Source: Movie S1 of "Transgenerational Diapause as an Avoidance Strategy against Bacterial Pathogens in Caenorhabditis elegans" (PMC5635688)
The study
The authors grow C. elegans for successive generations on lawns of pathogenic or harmless bacteria and follow population growth and development. They count dauer larvae (a non-feeding, stress-resistant diapause stage) as the animals that survive 1% SDS.

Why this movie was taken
It shows a living culture of second-generation (F2) animals on Salmonella enterica serovar Typhimurium MST1, before the plate is collected and treated with SDS. Companion movies show Pseudomonas aeruginosa PAO1 and E. coli plates. In the standard assay, five L4 hermaphrodites raised on E. coli OP50 are put on a seeded 90-mm agar plate at 20°C and the population is counted after 8 days. The worms are presumably wild type (N2); the caption does not say. Single greyscale view, no fluorescent marker described. The related still photographs were taken with a camera on a stereomicroscope; the movie was probably made the same way. Frame interval, duration and scale are not given; about half the frames in the file are duplicates.

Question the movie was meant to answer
What do the animals in this mixed population look like, how do they move, and where are they relative to the bacterial lawn before dauers are counted?

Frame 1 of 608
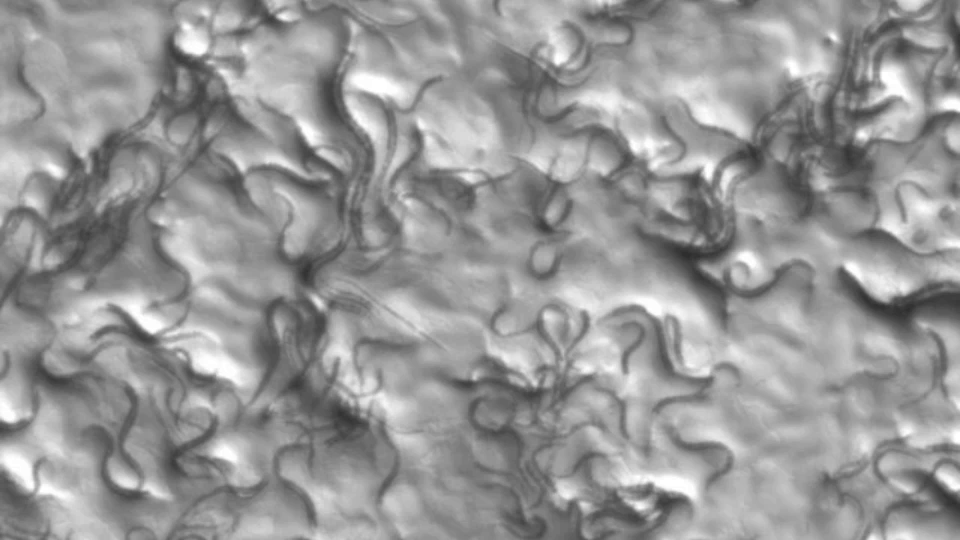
This plate holds a crowded C. elegans population, second generation on Salmonella, whose larvae can either grow to reproductive adults or divert into dauer. Each worm eats by pumping bacteria through its pharynx and crawls on its side, as body-wall muscle passes dorsoventral bends along the body against a film of water. From other work, young larvae weigh food against ascaroside pheromone, which reports crowding. Good conditions sustain TGF-β and insulin signalling and DAF-12-dependent reproductive growth; scarce food and high pheromone lower these signals and favour dauer, a thin, non-feeding larva with a sealed mouth and resistant cuticle. The study asks whether a pathogen diet also shifts that choice, with SDS survival as the test.

Now the population is dense and mixed in size: slender, probably larval worms lie among longer, thicker ones. Many hold sinusoidal or tightly looped postures, consistent with live, crawling animals, though one frame cannot show movement. Others lie side by side in strands and tangles. Sparse N2 worms usually disperse on plentiful food, but in other work very dense N2 on bacteria also form stripes and networks as oxygen falls [PMC7202895], so this clustering may reflect crowding and low oxygen, local food shortage or capillary adhesion in the wet film. No lawn edge crosses the view; in a closely related later protocol the lawn covers the whole plate [PMC7512553], so the worms are probably on bacteria, but how much food remains cannot be judged. Thinness alone cannot separate dauers from other larvae.

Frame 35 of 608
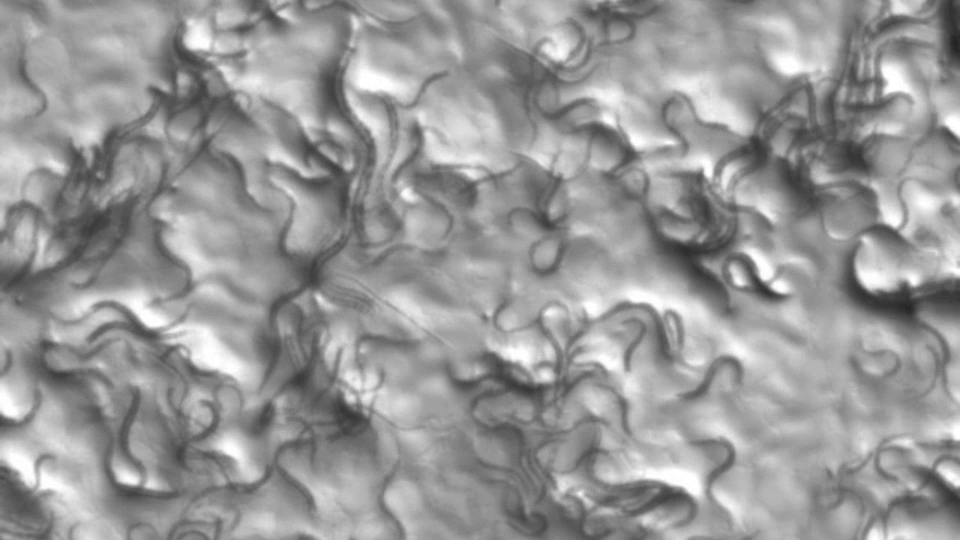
The animals are alive and actively steering, which the first frame could not show. Near the right-hand tangle, a slender worm curls one end back until it touches its own trunk, crosses over it, then advances out the other side as the loop behind it is drawn along. If that leading end is the head, this is a deep omega- or delta-type turn: muscle on one side contracts strongly while the opposite side relaxes, reorienting the animal in one manoeuvre. Beside it, a much thicker worm, probably an adult, bends progressively from a shallow curve into a hook, perhaps beginning a similar turn. Another slender worm swings out of the tangle into a wide arc.

Elsewhere many worms shift only slightly and the main strands persist, so the population mixes vigorous movers with slow or resting animals. In other work, dauers often lie still yet move quickly when disturbed, so stillness here cannot identify them. Capillary adhesion or crowding could also restrain bundled worms.

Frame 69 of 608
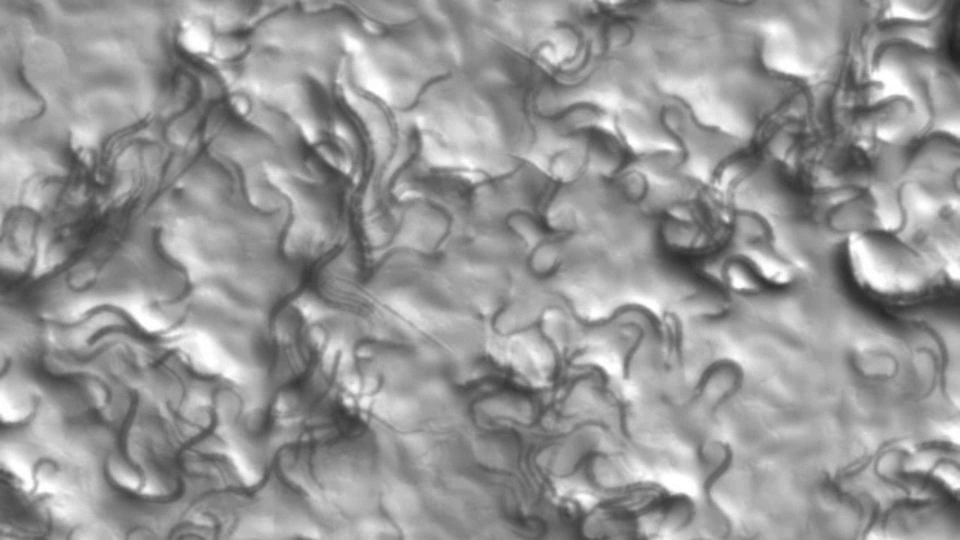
Several animals crawl and reorient here while the strands stay put, so individual worms move through the clusters without dispersing them. In the central strand, a thick, probably adult worm slides lengthwise. Its lower end draws clear of the junction where it had merged with others, and its upper end follows. Travel along the body axis is what propagating dorsoventral bends produce, and it argues that surface adhesion does not trap this animal.

Below the middle of the right side, a slender worm tightens from a loose S into a hairpin, and a neighbour curls its upper end inward. On the lower left, a looped worm opens into an S. Deep bends thus form and relax, as expected when body-wall muscle alternates sides; head and tail cannot be told apart, so reversals are possible.

The thick worm at the right edge holds its hook and shifts only slightly, so the turn suggested earlier is not completed. A neighbouring slender loop narrows beside it, either by active bending or by being pushed.

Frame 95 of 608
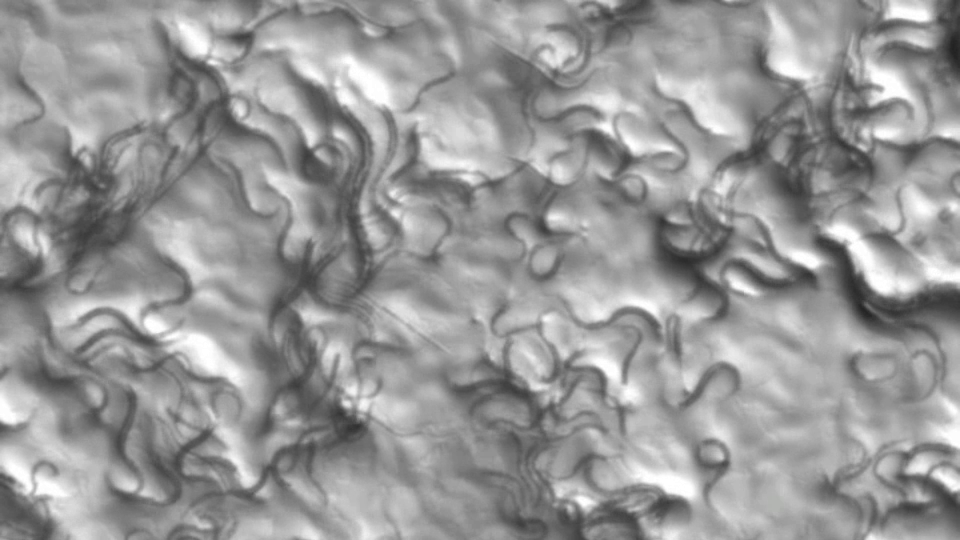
The large worm at the right edge is now crawling rather than turning tightly. Its free end pushes out and swings away from the hook, and the body behind follows while that bend relaxes into a shallow S. A new bend of opposite sign near the leading end is what alternating dorsal and ventral muscle contraction produces in ordinary undulation, so the turn I suggested earlier now looks unlikely. If this end is the head, the worm is moving forward.

Left of it, the worm that had crossed over its own trunk finishes undoing that loop: the crossing has opened and the body lengthens out of its S toward the same gap, so its deep turn ends in ordinary crawling. Another slender animal, reaching out from the curled group beside it, extends along the same line, so worms still meet and run together. Lower down, one slender worm closes an open hook until its tip reaches its own trunk, while its hairpin neighbour opens and extends one end.

The strands persist, with only local rearrangement. This vigour shows that both large and slender animals remain mobile on this plate, but mobility cannot reveal which slender ones are dauers.

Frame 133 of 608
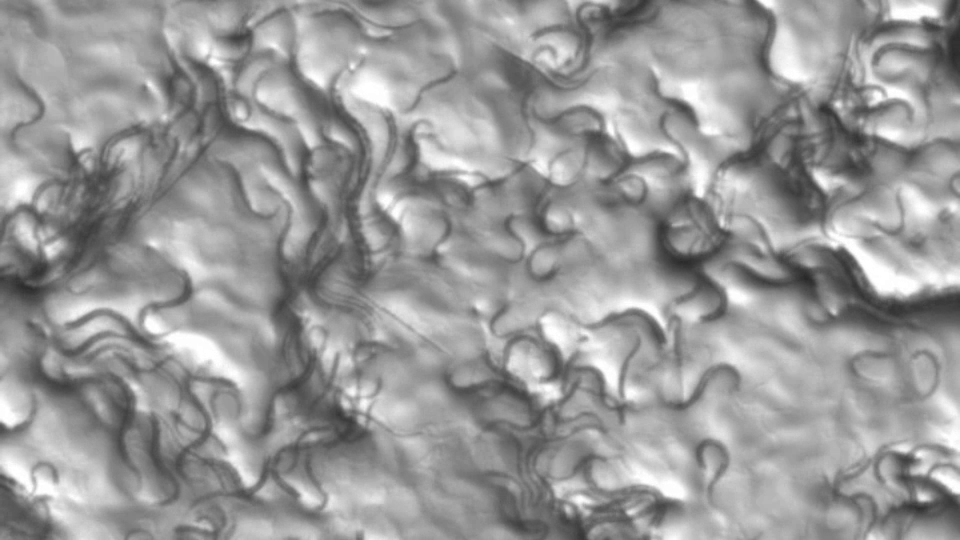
The large worm at the right edge keeps travelling. Its tapering front reaches left over the crest of its track, curls briefly downward until the tip touches the S-shaped neighbour, then straightens and reaches on, while the rest of its body slides along nearly the same curve. That fits undulation with a steering bend at the front, perhaps prompted by touch; in other work, nose touch triggers reversals and turns, but no withdrawal follows this contact. The neighbour lengthens the opposite way, so its near end passes down beside the large worm, and late in the interval the tip of another slender worm emerges beneath them both.

Left of that pair, a dark, curved worm closes from a U into a near-ring around several slender animals. It may be curling actively, or the shared water film may be holding them together. In the tangle above, looped bodies collapse inward while a slender S-shaped worm becomes clearer along its lower side.

The slender worm that had touched its own trunk reopens into a hook, so that deep bend was transient, as expected of muscle-driven turning. Elsewhere the clusters largely persist.

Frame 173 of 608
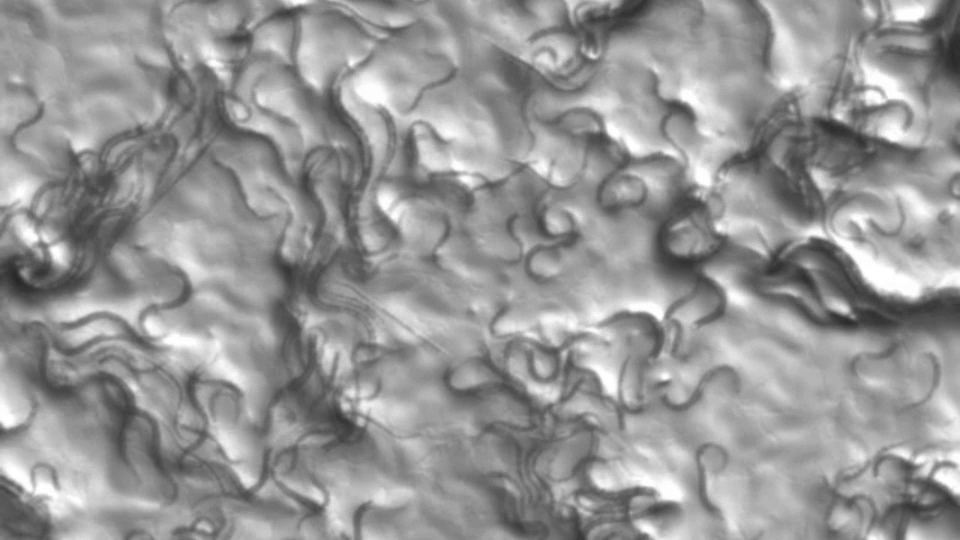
The large worm at the right edge and its neighbours are sliding past one another in close contact. The large worm's front advances leftward over the crest, then bends down until its tip meets the neighbour's rear. The neighbour moves the opposite way, its end nearest the ring drawing in as its other end extends toward the lower right. Along its outer flank the slender worm whose tip had just emerged pushes steadily toward the dark ring, so at least three animals now share this patch and travel in different directions. Bodies following curved tracks fit propagated undulation, and the shared water film may hold them flank to flank.

Left of this group, the dark ring stays closed around its contents, whereas a slender worm just above and to its left tightens a hook into a nearly closed loop, another deep, one-sided bend. Near the lower centre, a rounded loop narrows into a U.

The main strands persist despite this movement. Their occupants could be resting, crowded or held by the film, so this persistence says nothing about which are dauers.

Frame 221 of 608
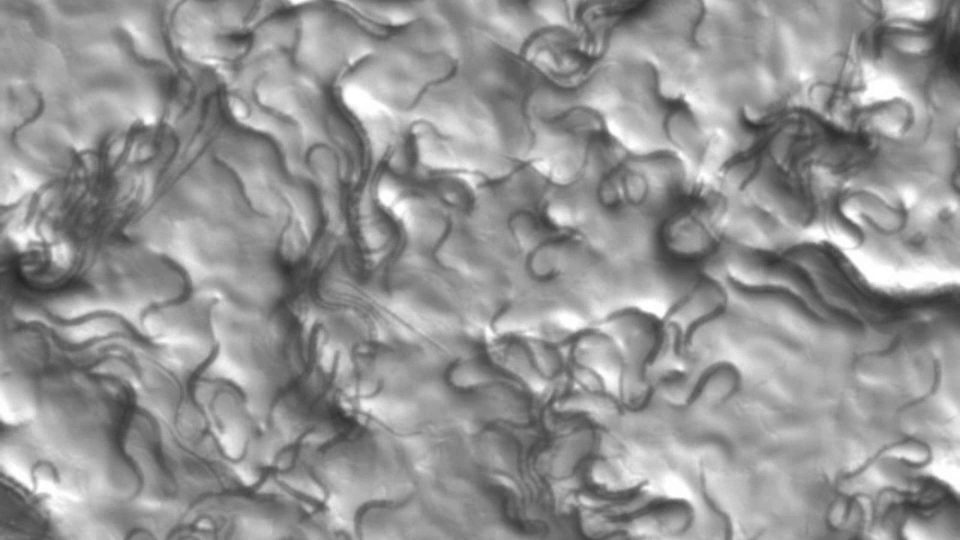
The slender worm on the outer flank of the group keeps travelling toward the dark ring. Its leading end pushes on in the direction it already had, and its body follows in shallow bends, so ordinary propagated undulation explains this without a reversal. Above it, the front of the large worm straightens and reaches farther toward the ring, then draws back before the middle of the interval, a brief probe. After this early activity the group slows, and its members lie nested, with crests and troughs aligned. In other work, C. elegans in close contact fall into step because out-of-phase bodies obstruct each other; that may be happening here, although film adhesion could also align them.

Above them, a looped slender worm unfolds into a deep S, and one body end works free of the tangle and curls outward. At lower left, a slender worm pushes an end well clear of its strand. Below the centre, a hooked worm straightens as it moves away, whereas another closes into a tighter double coil near the ring. Strands thus release individual animals yet persist, so at least some members are not trapped. None of this identifies dauers.

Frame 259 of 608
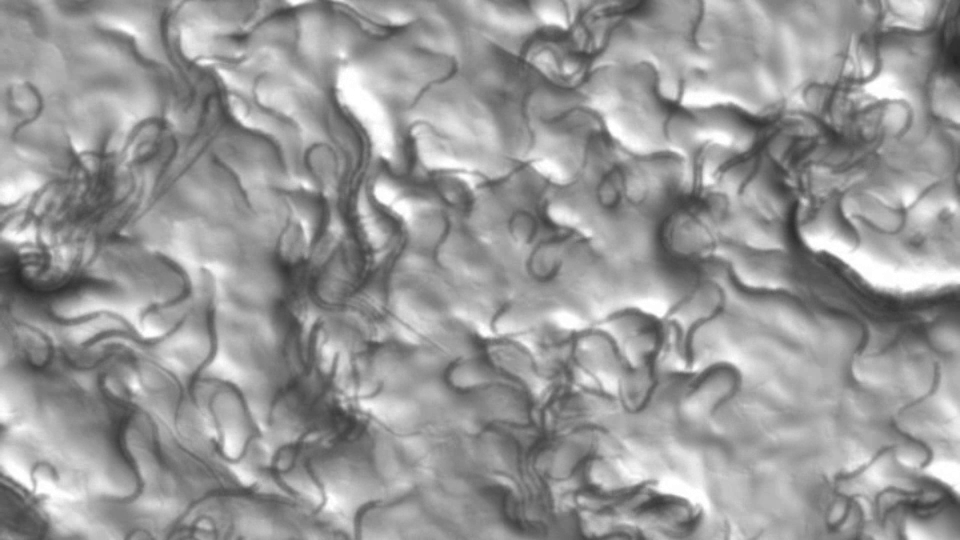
The nested group breaks up as its largest member steers out of step. Early in the interval the large worm at the right edge relaxes the downward bend at its front, swings that end the opposite way and pushes it up to the underside of the tangle, while the body behind keeps much of its curve. Muscle activity switching from one side of the front to the other would produce this, so the alignment I described was temporary and neither neighbours nor film held this animal fast. The neighbour nested against it becomes hard to follow, and the slender worm below extends its far end and bends it downward.

At the tangle's left side, a slender worm pushes out until it reaches a neighbour, so one animal reaches out of the tangle as the large one arrives. Such traffic could keep clusters in place while their membership changes, although no complete departure is seen here. The double coil near the ring loosens to a smaller loop, and the deep S below the tangle opens. The ring and main strands persist.

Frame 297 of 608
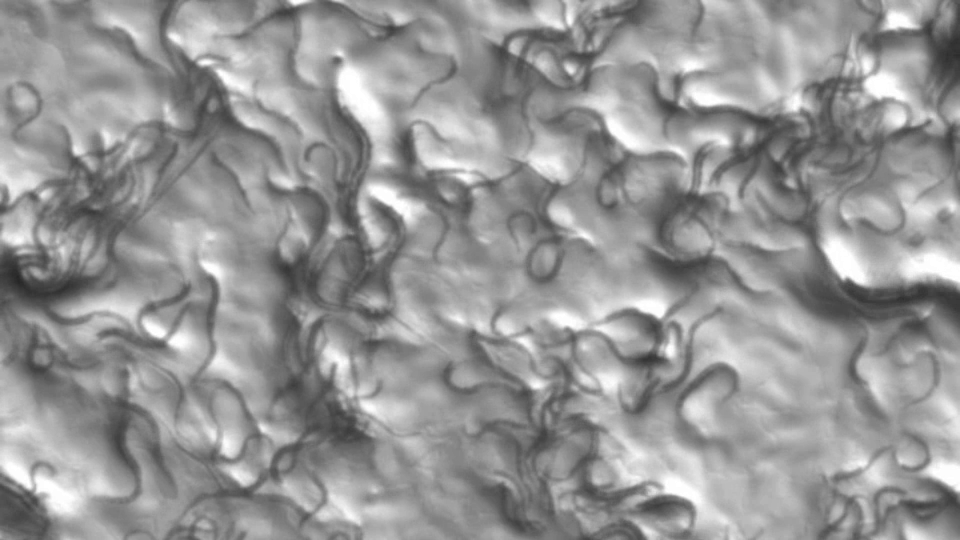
The large worm at the right edge probably reverses after meeting the tangle. Its front first rests against the tangle's underside with only small adjustments, then straightens, and late in the interval draws quickly back toward the lower right as the rest of the body slides toward the edge. Backing along its own track fits a body wave running from tail to head. In other work, nose touch excites sensory neurons such as ASH and FLP, which drive backward locomotion through AVA interneurons and A-type motor neurons. That could explain this withdrawal, but a spontaneous reversal is equally possible, and if this end is the tail, the worm is simply crawling forward.

The tangle does not follow the departing animal, so it holds together without it; a slender worm meanwhile extends from its right side. Near the centre, a hooked slender worm closes into a ring, and another loops at lower right. The main strands persist.

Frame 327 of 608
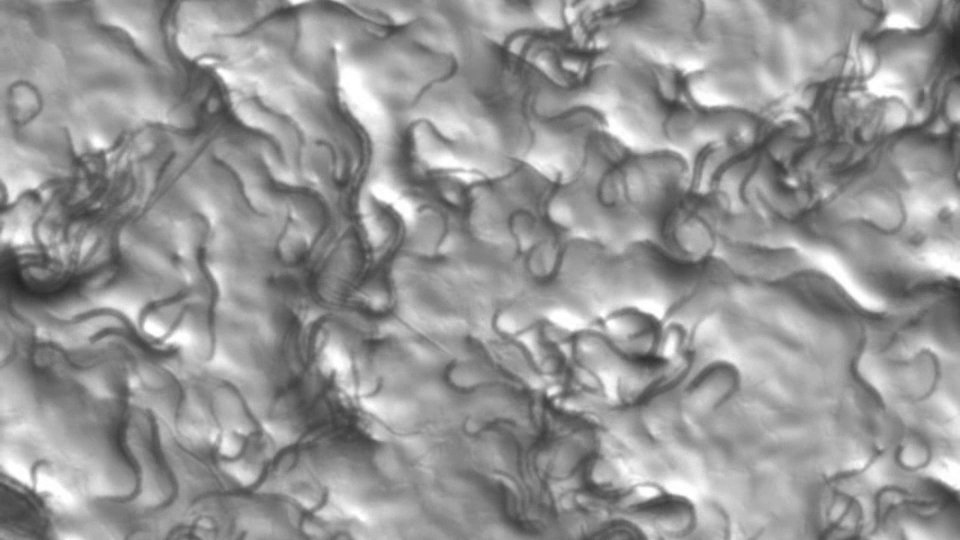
The large worm at the right edge completes its withdrawal from the tangle. Its near end slides back quickly along the curve the body had occupied, then more slowly until little of it remains in view. Sustained travel along its own track strengthens the reversal reading, though head and tail remain unresolved. Its departure uncovers the narrower body nested beneath it, probably the neighbour I had lost: that animal's right end draws back a short way as the large worm leaves, then stops, leaving a sloping ridge of body and raised water film. Contact or film drag could have pulled it, or it may have moved by itself.

The tangle again holds without the large animal, while one or more slender members straighten across its lower right side. Another worm arches in from the right edge above, so exchange with the surroundings may continue.

Near the centre, the newly closed ring reopens into a U, so that coil was another transient muscle-driven bend. In the lower-centre cluster, a long slender worm draws its extended end back among its neighbours, and the hooked animal beside it shifts and narrows its arch. The main strands persist.

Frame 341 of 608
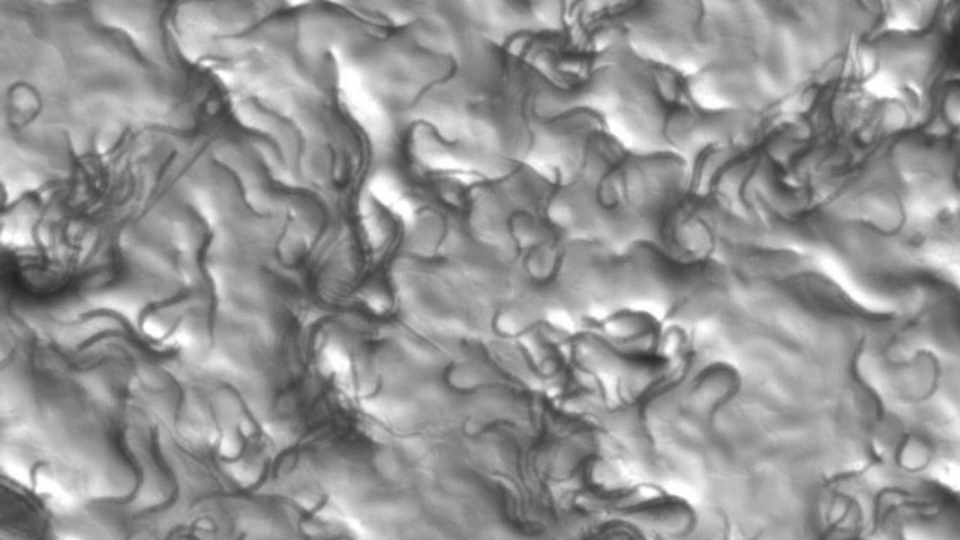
The population keeps making small, local movements along existing body curves, with no net dispersal. Right of the lower-centre cluster, the slender arched worm draws its left limb up over the crest while its other end lengthens downward and curls inward. This gradual sliding fits a propagated bend, with muscle at the advancing end adding a tighter turn. Beside it, the cluster pushes a slender body end outward again, probably the one just drawn in. Such back-and-forth could reflect alternating forward and backward locomotor drive, or one end probing while the rest stays anchored among neighbours.

Near the right edge, a slender worm extends its lower end downward toward a small ring-shaped animal, whose near limb straightens so that the ring loosens into a U. The body uncovered by the large worm, lying above them, creeps its free end slightly toward the right, so it is alive or still being dragged by relaxing film. The large worm remains hard to resolve, and the main strands persist.

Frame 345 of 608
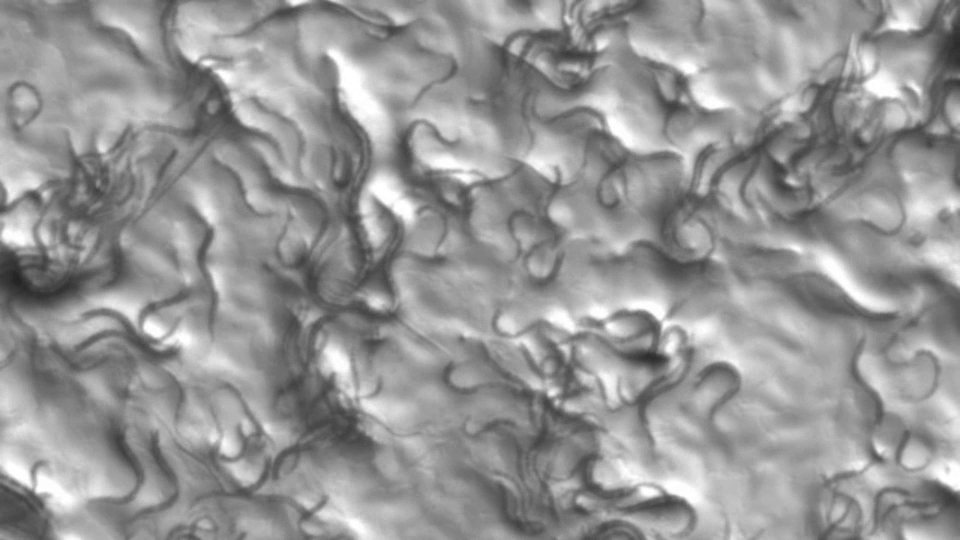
The population barely changes over this very short interval, even though the plate is jolted: the whole field jumps by about four pixels and returns, as a knock to the stage, plate or camera would do. Nearly every worm keeps its posture, and the strands, the tangle and the dark ring keep their outlines. In other work, a tap to the plate activates the touch neurons and usually makes worms back up briefly, and repeated taps habituate the response [PMC3750945]. No wave of reversals is visible here, but the jolt may not have reached the animals as vibration, so this is no test of their touch sense.

The hooked slender worm right of the lower-centre cluster holds its arch with at most a slight adjustment, so the sliding described earlier has slowed or is too slow to follow here. Crawling is slow relative to such a brief window, and worms also pause between bouts, holding a bend through sustained muscle tone or the grip of the water film. A pause this short cannot distinguish resting larvae from quiescent dauers, and it neither supports nor weakens the earlier idea that clusters persist while individuals move through them.

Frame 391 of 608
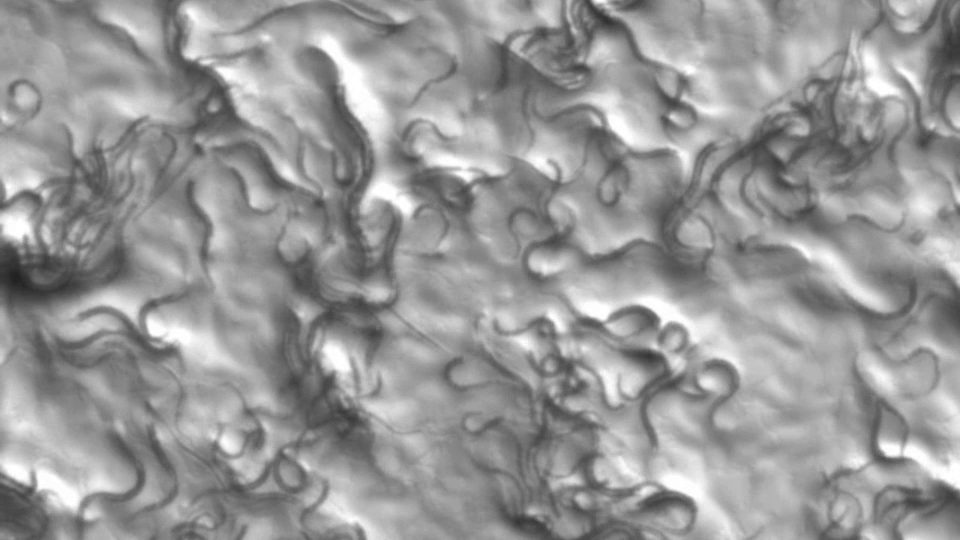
The dark ring is releasing a slender occupant, so these nested animals are not permanently trapped. A body on its left side lengthens in shallow waves early in the interval, while the inner coil of the ring opens and its centre clears. The worm's far end then reaches the U-shaped animal near the centre and seems to curl there, though the two overlap and the loop could belong to either. Uncoiling as the body slides out fits propagated undulation ending in a steering bend.

At right, the body uncovered by the large worm extends its lower end and hooks it upward. Relaxing film could not bend it this way, so this is a live worm moving by itself, probably the neighbour I had lost.

The hooked slender worm beside the lower-centre cluster ends its pause and curls its left end inward until the arch nearly closes. In the upper-centre bundle, another worm reaches out toward the lower right. The main strands persist while individual members rearrange.

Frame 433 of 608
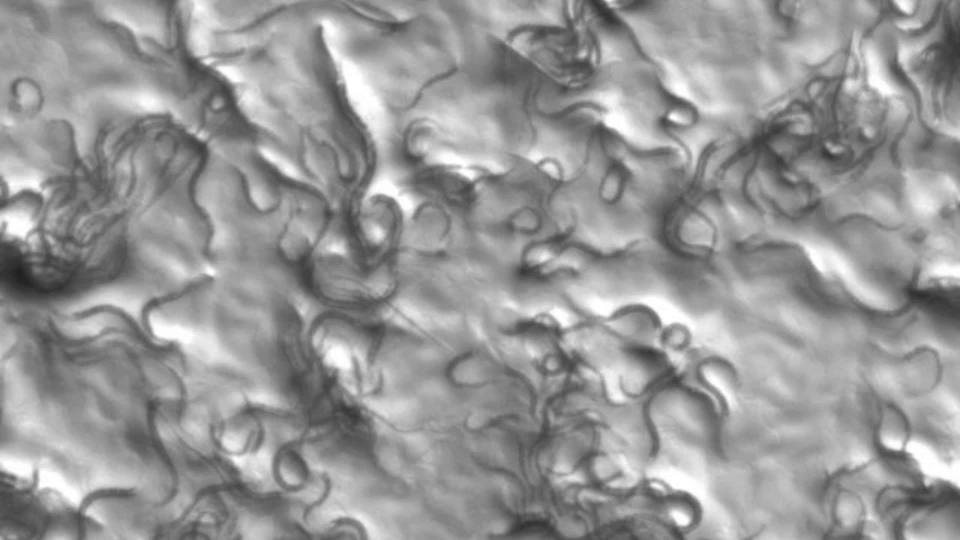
A thick worm, probably the large one that withdrew earlier, returns from the right edge and meets the hooked neighbour. It approaches early, then stays against the neighbour's upturned end, which keeps its bend, so this contact triggers no visible withdrawal. In other work, gentle touch often fails to evoke a reversal, especially after repeated contacts; habituation is one possibility in such crowding, but shared water film could also hold the two together.

Elsewhere, deep bends relax. The slender worm beside the lower-centre cluster tightens its loop slightly, then reopens it into an arch. The body that left the dark ring is now clear of it, and the coil at its far end breaks late into shallow, separate bends, supporting overlap of two animals. A thick worm at upper centre straightens its curved tip and extends it.

At left, slender members of the strand arch outward until they reach the neighbouring group, bridging two clusters. Such probing could exchange members, though no complete transfer is visible, and it does not identify dauers.

